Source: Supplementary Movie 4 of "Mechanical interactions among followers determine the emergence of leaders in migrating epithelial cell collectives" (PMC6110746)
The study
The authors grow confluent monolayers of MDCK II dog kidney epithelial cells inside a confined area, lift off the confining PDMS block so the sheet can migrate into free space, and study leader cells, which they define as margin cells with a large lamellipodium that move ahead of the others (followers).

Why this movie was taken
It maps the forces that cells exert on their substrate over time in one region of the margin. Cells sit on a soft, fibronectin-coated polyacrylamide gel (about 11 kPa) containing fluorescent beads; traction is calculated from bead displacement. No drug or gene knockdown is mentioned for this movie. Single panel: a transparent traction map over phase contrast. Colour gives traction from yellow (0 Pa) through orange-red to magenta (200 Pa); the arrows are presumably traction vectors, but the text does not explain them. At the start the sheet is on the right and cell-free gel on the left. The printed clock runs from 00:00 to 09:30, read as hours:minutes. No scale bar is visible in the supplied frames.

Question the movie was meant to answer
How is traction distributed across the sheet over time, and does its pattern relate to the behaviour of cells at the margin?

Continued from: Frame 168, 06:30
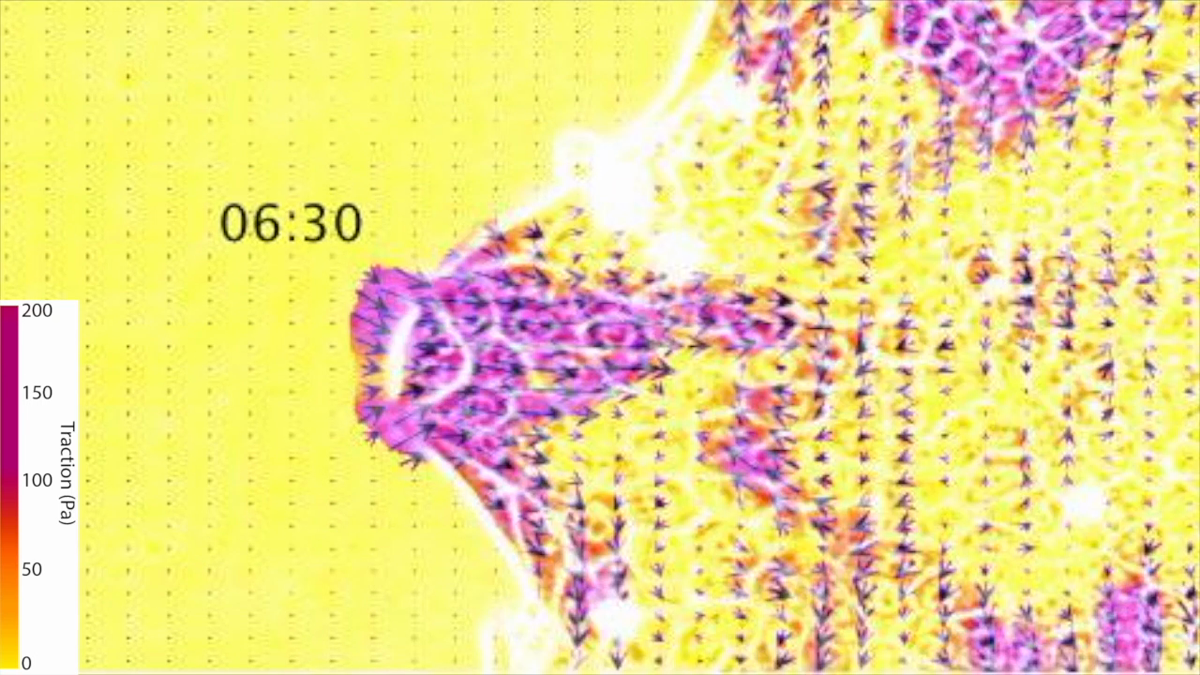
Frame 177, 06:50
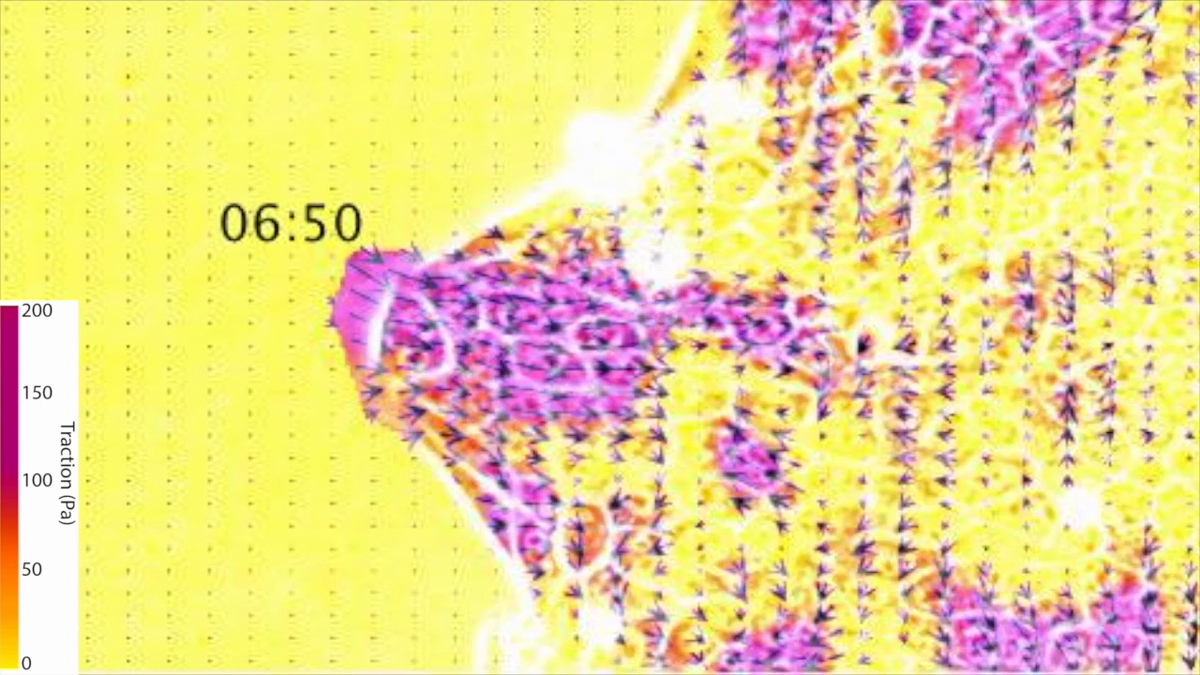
The leader is becoming asymmetric, with grip and protrusion favouring the upper part of its front. Its tip pauses until 06:40 while the body edges forward and pull in the lower corner begins to drop. By 06:50 the upper front surges and tapers to a blunt point, while the lower corner barely moves and pulls only weakly. Adhesions there have probably disassembled or lost actomyosin load, while actin polymerisation continues above. This could begin a turn or be a brief fluctuation.

Followers directly behind strengthen into a broader block by 06:50, with arrows still pointing rearward. The strand behind them lengthens by 06:40, then weakens at its far end, and the separate oblique patch shrinks to a few cells. Support thus concentrates close behind the leader.

Lower-edge cells regain strong pull, but farther from the leader. Deeper, the split lower patches nearly rejoin, a new patch appears nearer the margin, and upper pull spreads marginward, so follower groups still act partly independently of the leader.

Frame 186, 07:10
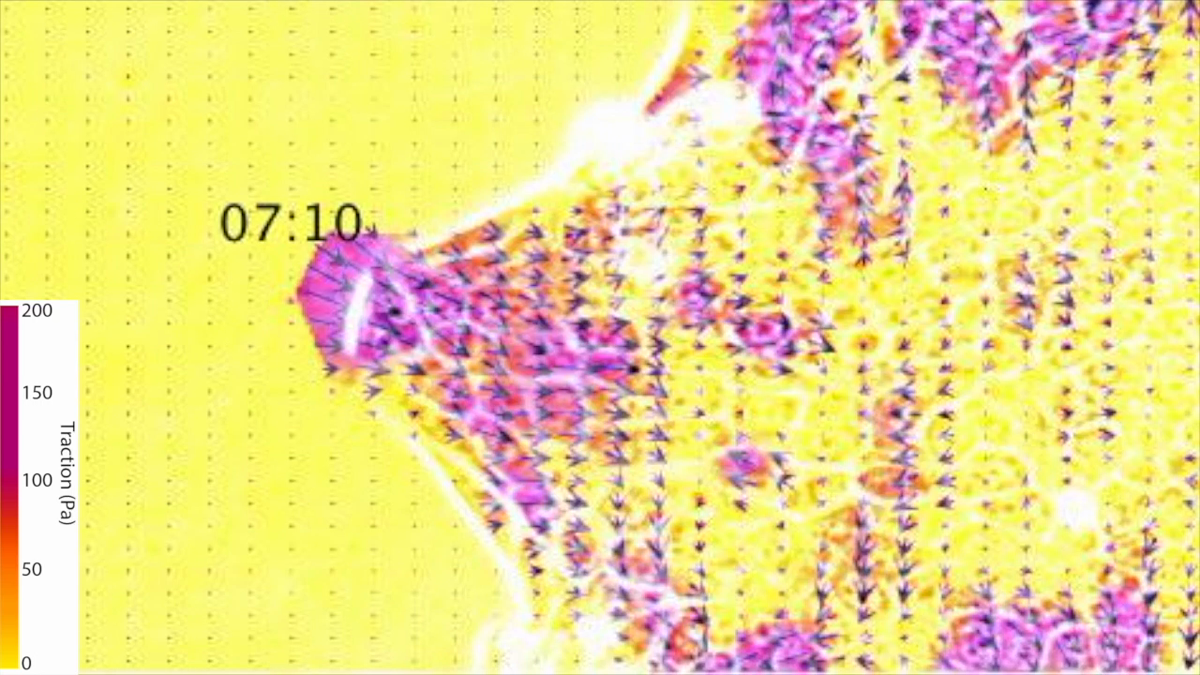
The leader now commits further to the asymmetry noted at 06:50, which looks more like a turn than a flicker. Its upper front surges by 07:00 and then slows, while its lower corner stalls and loses nearly all its pull, leaving the strong traction as a compact fan tilted toward the upper margin. The bright-edged body follows. A weakly pulling lamellipodium hardly shows against bare gel on this map, and the companion stress map of the same cells shows the lower corner still in place, so it has stopped and unloaded rather than withdrawn. Its adhesions have probably lost actomyosin load while actin polymerisation continues above.

Follower support peaks, then falls. At 07:00 the block behind the leader still pulls strongly, including cells at its upper edge, while the strand breaks off and leaves a small isolated patch. By 07:10 much of the block drops to moderate traction, strongest at its rear and in an oblique band along the lower flank. Arrows still point rearward, so the cells keep their direction of pull but probably reduce contractility or adhesion. The leader's own pull stays high, so it does not need equally strong followers moment to moment.

The oblique patch shrinks, whereas upper interior pull extends inward behind the margin.

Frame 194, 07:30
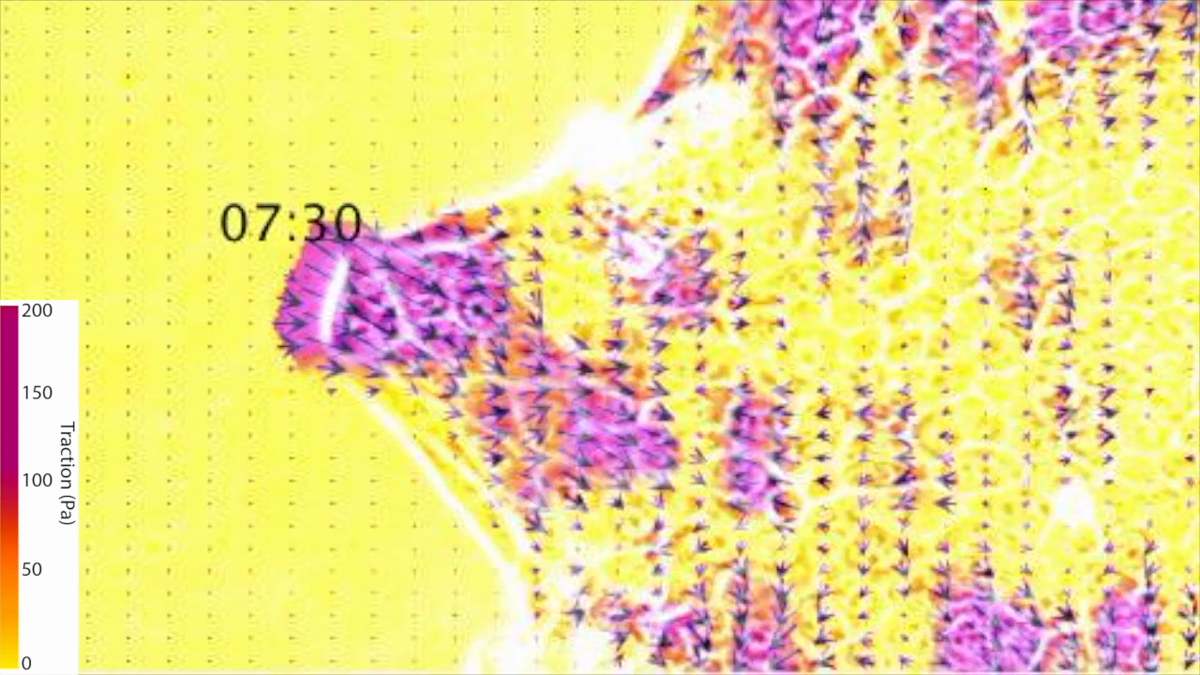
The leader straightens its advance rather than continuing to turn. Its lower front now gains at least as much ground as its upper front, and clearly more by 07:30, so the blunt point shifts downward and the strongly pulling fan becomes broad again, with the bright-edged body keeping pace. Actin-driven protrusion has probably resumed there; the lower rim still pulls only moderately, perhaps because its new adhesions are not fully loaded. The asymmetry at 07:10 was therefore more likely a brief fluctuation than a committed turn.

Followers reorganise into separate pulling groups. By 07:20, upper followers and the lower flank drop to weak traction, while cells just behind the leader and a second group farther back strengthen. By 07:30 these two are joined only by moderate pull, and the once-small patch behind them has enlarged. Local relaxation of contractility or adhesion could open these gaps, while junctions may still transmit load across them. The leader's steady advance does not require a uniformly pulling column.

Upper interior pull recedes and weakens by 07:30, again independently of the leader.

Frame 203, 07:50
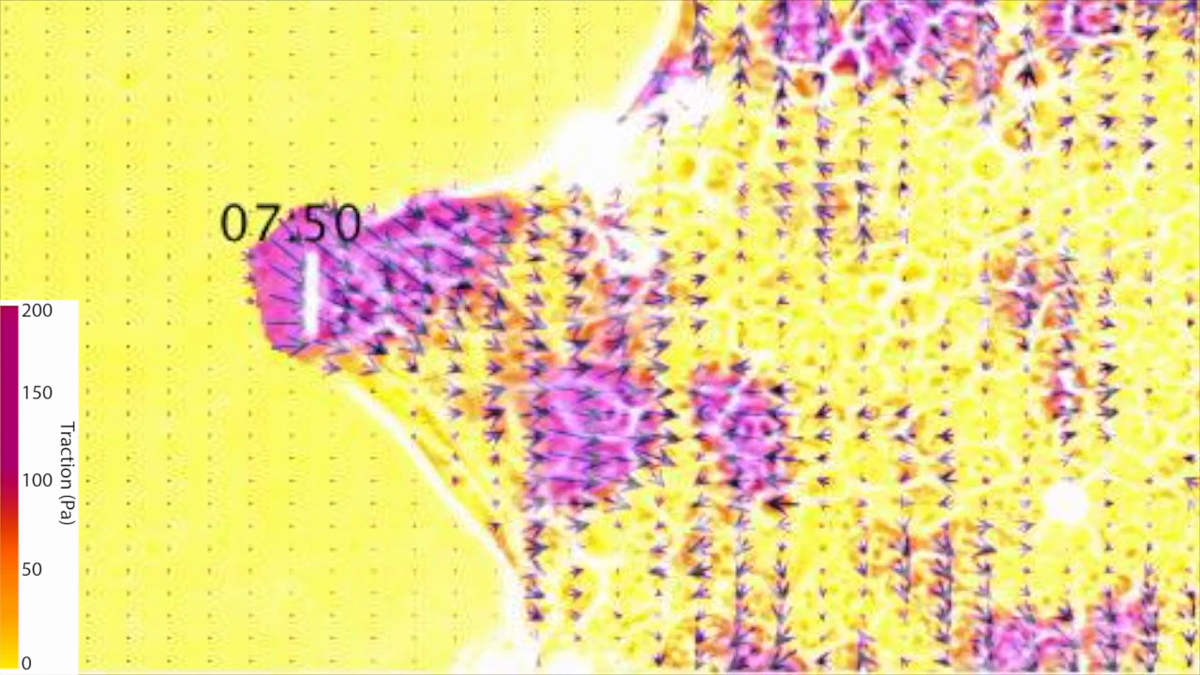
The leader pauses and then makes another protrusion burst, while its link of strong pull to the followers closes and reopens. By 07:40 its tip has hardly moved and the bright-edged body edges up. By 07:50 the lamellipodium surges well ahead of the body, most at its upper corner, so the straightening noted at 07:30 was itself brief. Actin polymerisation probably drives this, and strong traction almost out to the new edge suggests adhesions there engage quickly.

Followers bridge the gap during the pause, forming one strong-pulling column behind the leader. As the tip surges, that bridge and the lower flank relax and strong pull extends along the upper flank. Cells in the bridge probably reduce contractility or adhesion, or pass load through junctions. The sequence permits follower priming of the burst but does not prove it.

The rear block stays strong and still points rearward, but the enlarging patch just behind it points the other way, toward the margin. If the arrows show traction, these neighbouring groups pull toward each other, so part of the follower pull cancels locally instead of supporting the leader.

The lower concave edge barely advances, and pull near the lower margin fades.

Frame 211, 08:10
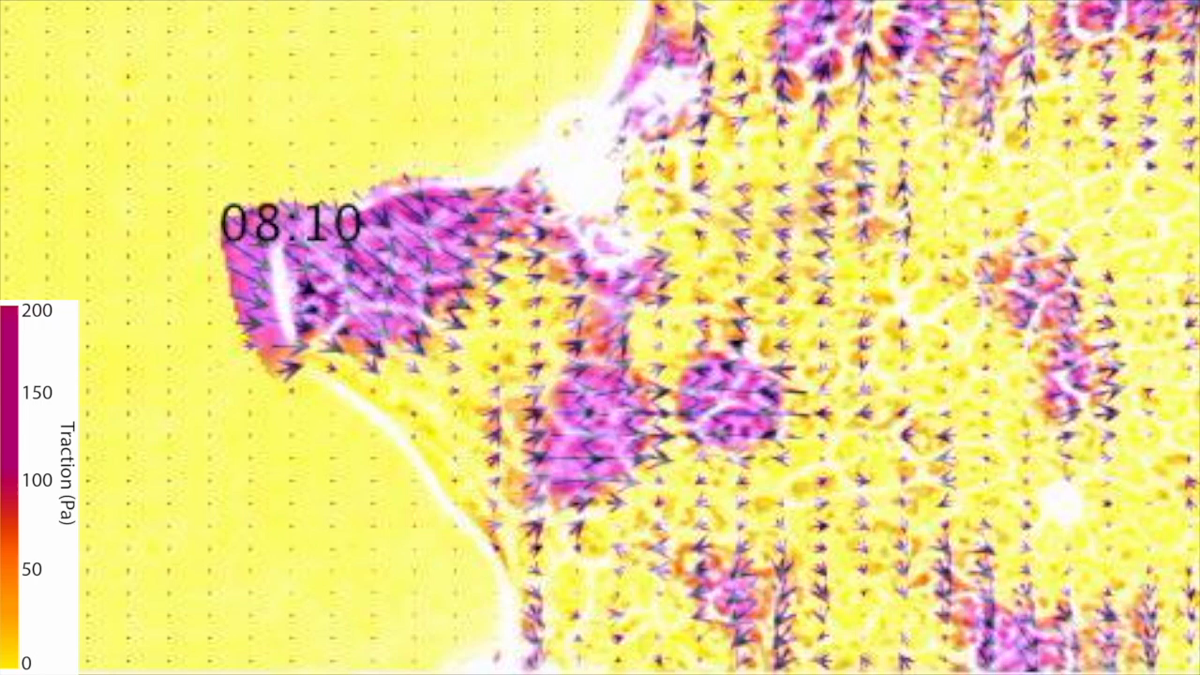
The leader settles into steady migration: its lamellipodium and bright-edged body advance together by similar amounts, so protrusion, adhesion and contraction are again well matched. By 08:10 its lower corner flares outward with only moderate traction at the rim, probably because actin polymerisation has run ahead of loading on new adhesions.

Its mechanical link to followers shifts to the upper side. By 08:00 cells directly behind the leader weaken, while the rear block extends strong pull up to the neck, nearly joining the leader's group along the upper flank. By 08:10 pull recovers close behind the leader, but the column thins and the weak zone between them widens. Followers there probably reduce contractility or adhesion, while junctions may still carry load across the gap.

The patch behind the rear block first contracts, then becomes a compact cluster whose large arrows point toward the margin and meet the block's rearward arrows head on. The opposition seen at 07:50 therefore persists and sharpens. A deeper follower group strengthens. Steady advance thus continues despite changing follower support, some of it pulling against the rest. The lower concave edge only creeps forward, with weak traction.

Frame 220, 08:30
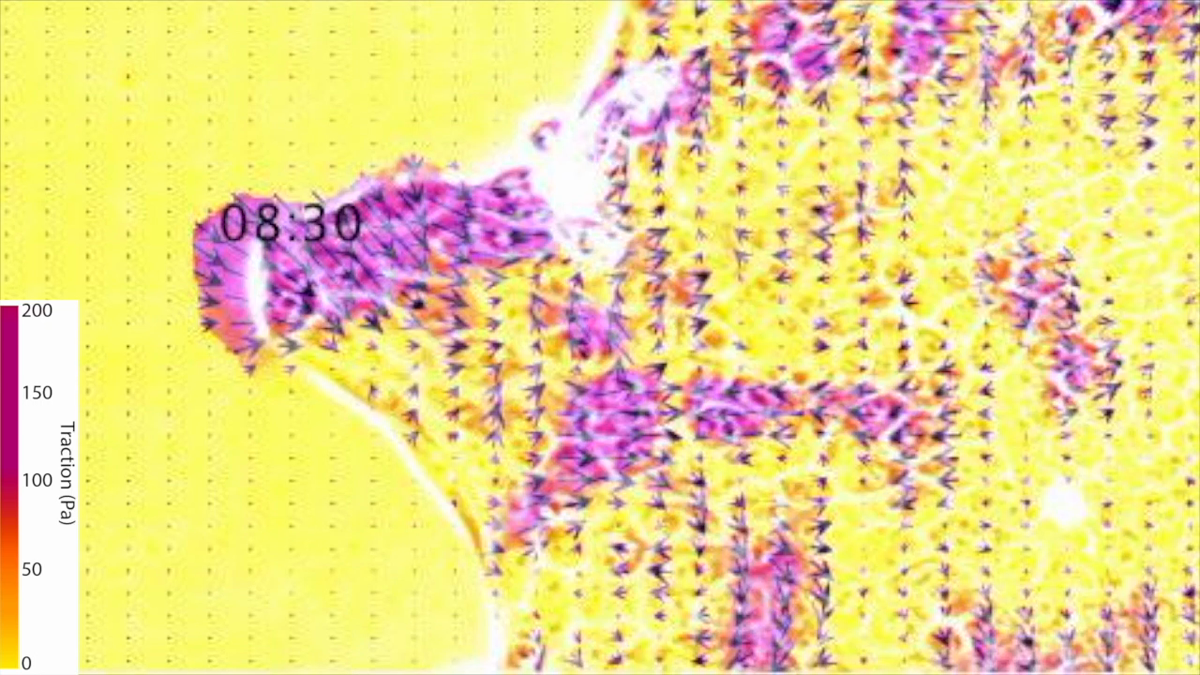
The leader keeps migrating, but in staggered steps: its bright-edged body comes up most by 08:20, and its front extends most by 08:30. Over the two steps both gain similar ground, so protrusion and grip balance over about 20 minutes rather than at every moment. The lower rim still pulls only moderately, probably because its new adhesions stay lightly loaded. The margin above the leader advances nearly as far, the concave edge below much less.

The leader's strong pull becomes a narrow column along its upper flank to the neck by 08:20, as cells on its lower flank relax. The rear block loses its upper arm at that time; by 08:30 it has a new arm toward the lower margin, and a small patch partly refills the gap behind the leader.

Deeper followers are recruited into a line: the compact cluster shrinks, then joins a newly pulling group behind it by 08:30. The line keeps the cluster's marginward arrows, opposing the rear block. If these show traction, the cells between should be under tension, yet the companion stress map of the same cells shows only low stress there. The opposition may therefore be weak or short-range, but not all follower pull drives the sheet forward.

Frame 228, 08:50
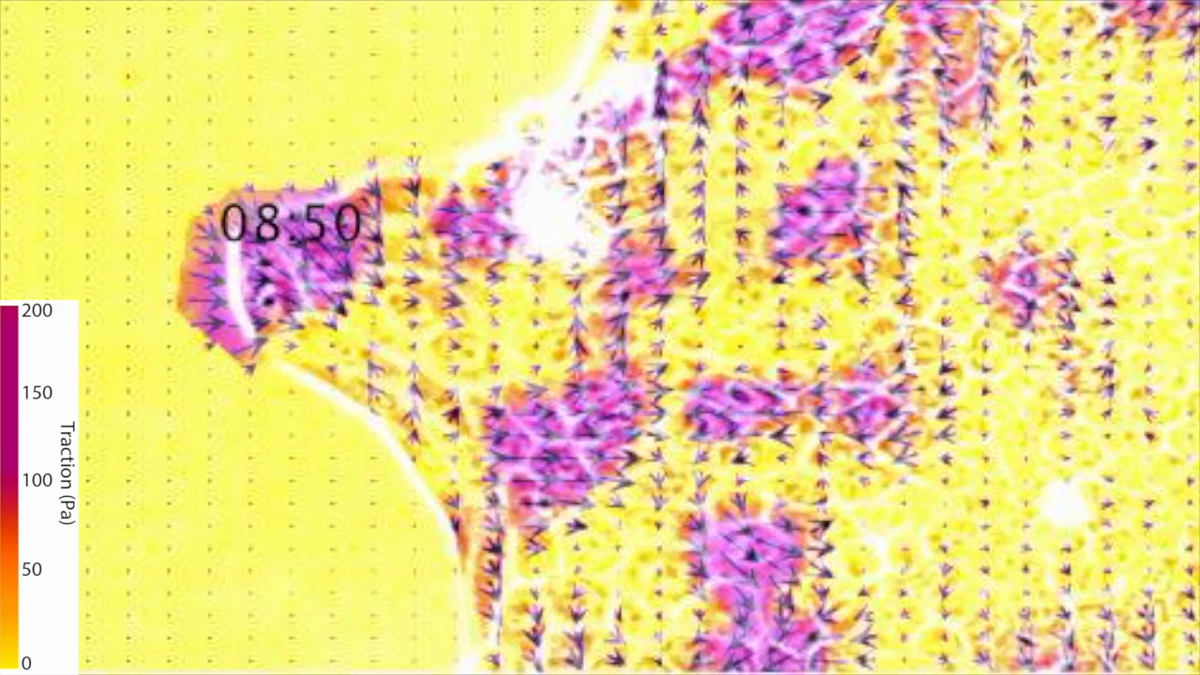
The leader continues to alternate catch-up and extension, and its pull detaches from the followers. Its tip holds still to 08:40 while the body moves up and the lower rim becomes strongly loaded, probably as adhesions there engage actomyosin. By 08:50 both advance, and a fresh upper rim pulls only moderately, as expected if protrusion has outrun adhesion loading.

The narrow column breaks by 08:40, leaving strong pull in the leader and in a separate neck patch, which then shrinks. Cells between them probably reduced contractility or adhesion, though junctions may still carry load. The leader advances despite this break, so continuous follower traction is not required moment to moment.

Elsewhere, followers strengthen: the rear block spreads toward the lower margin, a new interior patch appears, and the upper interior and lower patches enlarge. The opposing deep line strengthens, then splits. Parts of the lower margin now gain at least as much ground as the tip, with weak-to-moderate pull near the edge. This could reflect its own crawling or edge-cable tension. The companion stress map shows stress rising in these edge cells; if that stress is tensile, pushing from behind is less likely.

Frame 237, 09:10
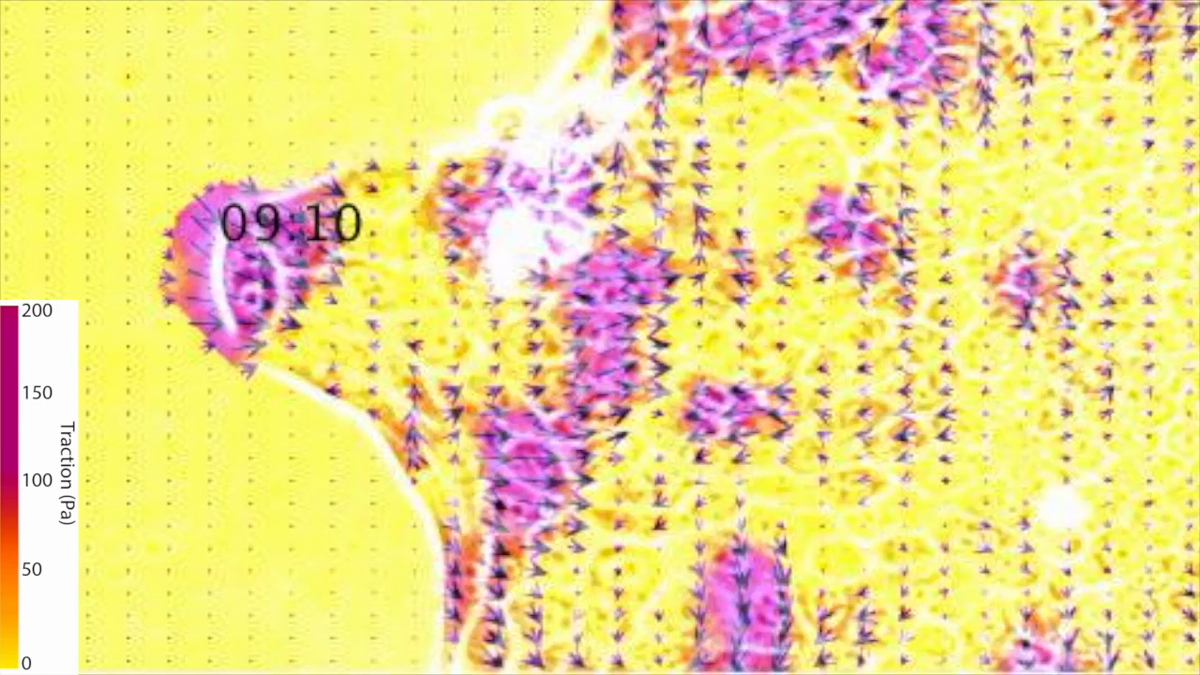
The leader goes through another catch-up-and-extend cycle, but most of its follower column no longer pulls strongly. Its tip barely moves until 09:00 while the bright-edged body advances; then both move, and by 09:10 the lamellipodium has a rounded front with a moderately loaded lower rim, as expected if actin polymerisation outpaces adhesion loading. Its strong pull contracts from the rear into the leader itself, leaving weak traction between it and the neck, though junctions may still carry tension there.

Followers instead align their pull across the base of the protrusion. The rear block joins the patch above it into a curved band at 09:00, with arrows mostly rearward, then nearly splits by 09:10. A brief patch behind the concave edge fades too. The opposing deep line collapses to one small group, and the new interior patch shrinks, while upper interior pull reaches the margin.

The lower margin advances about as far as the tip by 09:10 as pull strengthens along its edge, favouring some crawling of its own.

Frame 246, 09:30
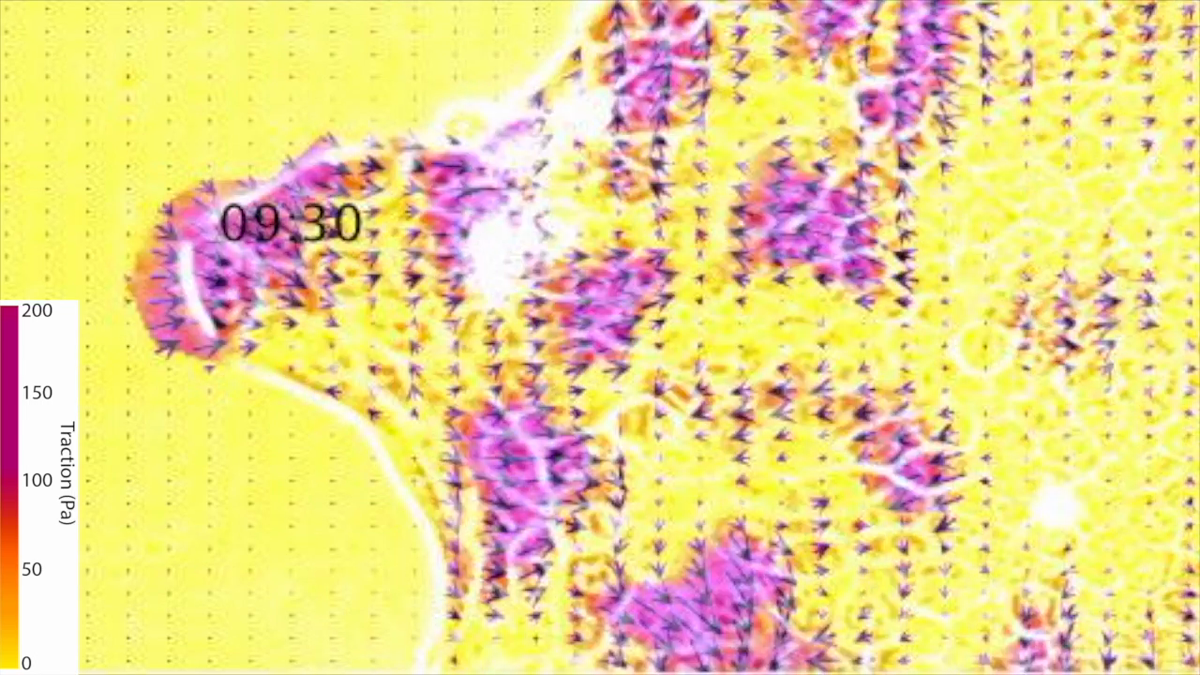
The leader ends the movie with another catch-up-and-extend cycle as it regains mechanical support along its upper flank. Its tip holds still to 09:20 while the bright-edged body edges up, then surges by 09:30, leaving a fresh rim with only moderate traction, where adhesions are probably not yet fully loaded. Cells between leader and neck start pulling by 09:20, before the surge, and by 09:30 strong pull nearly links the two, so the detachment at 09:10 was temporary.

The follower band across the base splits, and pull along the lower edge rises, then fades, as that margin creeps. Deeper, the opposing group spreads into a line, then shifts rearward; a marginward-pulling patch enlarges as upper interior pull fragments, while the lower patch expands.

Overall, traction spans many rows in shifting groups. Strong pull preceded this leader's lamellipodium, but one leader's map cannot show whether follower forces selected it.

